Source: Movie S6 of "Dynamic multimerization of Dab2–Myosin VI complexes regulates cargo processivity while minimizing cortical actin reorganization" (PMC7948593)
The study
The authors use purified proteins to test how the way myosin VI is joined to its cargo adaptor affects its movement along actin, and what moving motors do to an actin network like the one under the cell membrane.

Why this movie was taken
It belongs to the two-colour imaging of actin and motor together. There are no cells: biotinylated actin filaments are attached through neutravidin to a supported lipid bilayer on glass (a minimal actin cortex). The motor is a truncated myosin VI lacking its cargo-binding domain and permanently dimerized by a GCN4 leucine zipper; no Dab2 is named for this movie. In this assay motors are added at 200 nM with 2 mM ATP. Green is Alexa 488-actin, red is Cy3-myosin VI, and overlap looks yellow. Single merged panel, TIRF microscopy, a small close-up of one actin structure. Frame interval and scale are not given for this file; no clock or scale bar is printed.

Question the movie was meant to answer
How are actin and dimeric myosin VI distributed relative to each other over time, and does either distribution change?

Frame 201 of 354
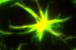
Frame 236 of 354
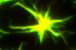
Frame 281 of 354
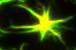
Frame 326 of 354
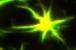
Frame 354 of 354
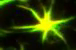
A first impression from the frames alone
An arm seems to bow by gaining contour length, not by being compressed. The arm is nearly straight around frames 236 to 253, then bows strongly by frame 326, yet its outer end and the core do not clearly approach each other. A curved path over a similar span needs more length. Filaments could be sliding outward past each other or fed out of the core, which would be local extension within a structure that is otherwise gathering. In other active actin and microtubule systems, antiparallel sliding is known to extend bundles. Sideways movement of the root is the main alternative. Slack is later lost from about frame 340, so the length change may be reversible.

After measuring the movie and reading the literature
Bowed actin arm shows no lasting length gain
In one arm of one motor-gathered actin star, a real late bend comes with no lasting gain in visible length over the straight arm, and the tenth of a micrometre of slack it needs is too small for this movie to show where it came from.

What would settle this, marks on the filaments, is absent from the file. What follows concerns the visible length of one arm in one aster.

Dimeric myosin VI gathers membrane-bound actin into a star. Late in the movie its upper-left arm bends, and the first reader thought its ends stayed apart, so that it must have lengthened.

The bend is real: its sagitta exceeds the straight-arm maximum in 60 of 60 frames 281-340 and reaches 2 px. Rigid drift cannot do this.

Lasting lengthening over the straight arm is not seen. At six brightness cuts, 0 of 20 late frames have a longer visible contour than the median of frames 241-262. That reference includes a hook at the outer end, which opens at 264-274; leaving it out makes the arm look shorter than it was. Because the tail also fades, a falling visible length does not prove that material left the arm.

Within the reader's own window the answer depends on the cut. Compared with 281-290, late frames are longer in 0, 0, 0, 1, 13 and 18 of 20 as the cut rises from 60 to 150, and at the brightest cut the span falls in only 3 of 20. The reader's impression was therefore fair for the bright part of the arm, although the gain there is 0.1-0.4 px. A 2 px bow needs only about 0.6 px, or 0.1 µm. Between fixed distances from the core, bow follows chord loss (rho -0.62) and not contour (0.15), but growth of 0.1-0.2 px could hide.

Other results against my reading: patch motion puts the inner and outer arm about 0.7 px farther apart, weakly constrained; an internal step to outer edge distance grows before the bow and again at 340-351; and at 276-303 the pattern moves outward, faster further out, as sliding predicts. Neighbouring arms move less. That edge advance is undone by 321-330 while the bow grows, and it coincides with dimming and re-brightening of the tail. Feeding from the core is disfavoured: arm actin signal drops 12%. Loss of slack after 340 is not seen between the gates.

I favour a change of shape, the root and outer part shifting relative to the middle, at 0.7. Its cause is untested. Bent arms also occur, uncounted, in the other dimer movie. The source paper plots core intensity only. Bending of membrane-bound actin by myosin is published (PMC3545444); all that is left here is one more bend.

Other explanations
1. Sliding extension. Needed test: separation of marks; not possible. For: pattern flow at lagged starts 276-290 is outward and faster further out (+0.02, +0.04, +0.08 px/frame); the fitted edge moves out 1.5 px between 281-290 and 301-310; contour from 281 is longer at cuts 130 and 150. Control arms do not explain it fully: the left tip moves outward only 0.1-0.6 px over 283-300, and the right tip outward by a similar small amount. Against: 0 of 20 late frames exceed the straight arm at any of six cuts; the 1.5 px edge advance is undone by 321-330 (24.35 to 23.1) while the bow continues to grow; the tail dims near 284 and re-brightens; step-to-edge distance changes only 11.2 to 11.5 px over 281-339. Probability about 0.08 that lasting extension makes the bow.

2. Feeding from the core. Predicts rising arm actin; green arm signal is 12% lower at 331-339 than at 281-290. Against it, though green is not a calibrated mass. Probability about 0.04.

3. Compressive buckling by motors. Compatible with chord loss; force and polarity untested. Overlaps with the favoured account, cannot tell.

4. Drift or image artefact. Aster drifts right about 2 px, and the image jumps once at 301. Cannot create a 60 of 60 frame bow; may add to the transient.

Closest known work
Nearest opened: PMC3545444, Vogel 2013 (passages). Same: actin bends in a motor-driven actin cortex on a bilayer, attributed there to compressive stress from motors. Differs: myosin II filaments, single filaments, low ATP, breakage; no aster arms. Left as new here: only that one arm of a myosin VI dimer aster bends, with cause untested.
PMC7948593 (source, passages): same aster; core accumulation only.
PMC7846802, Bleicher 2021 (passages): extensile bilayer networks; non-muscle myosin II and VASP, and extension needs free monomer.
PMC5007339, Linsmeier 2016 (passages): disordered actomyosin contraction; easier filament bending aids contraction in simulation.
PMC3388086 (passages): clusters joined by actin arms in myosin II gels.
PMC11268426 (listing only): extensile microtubule/kinesin-14 bundles.
PMC3529094 and PMC3649007 could not be opened.

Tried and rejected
First trace anchored to a fixed axis ran onto the bright upper-left neighbour; replaced by a geodesic trace with perpendicular centring. Even that jumps to the neighbour beyond about 28 px after frame 270, so apex rows after 273 were discarded. Arm-actin sums use a fixed 2-26 px range that runs past the visible tip late on. Synthetic arms: sagitta 2, 3, 4 px measured as excess 0.23, 0.53, 0.95 against true 0.32, 0.71, 1.25. I had said contour from 281 changes by about zero or falls at all cuts tested; a wider set of cuts shows it rising at 130 and 150, so that is narrowed. I had also said another arm makes a similar excursion; re-measured, it is smaller, so that no longer counts as an explanation.

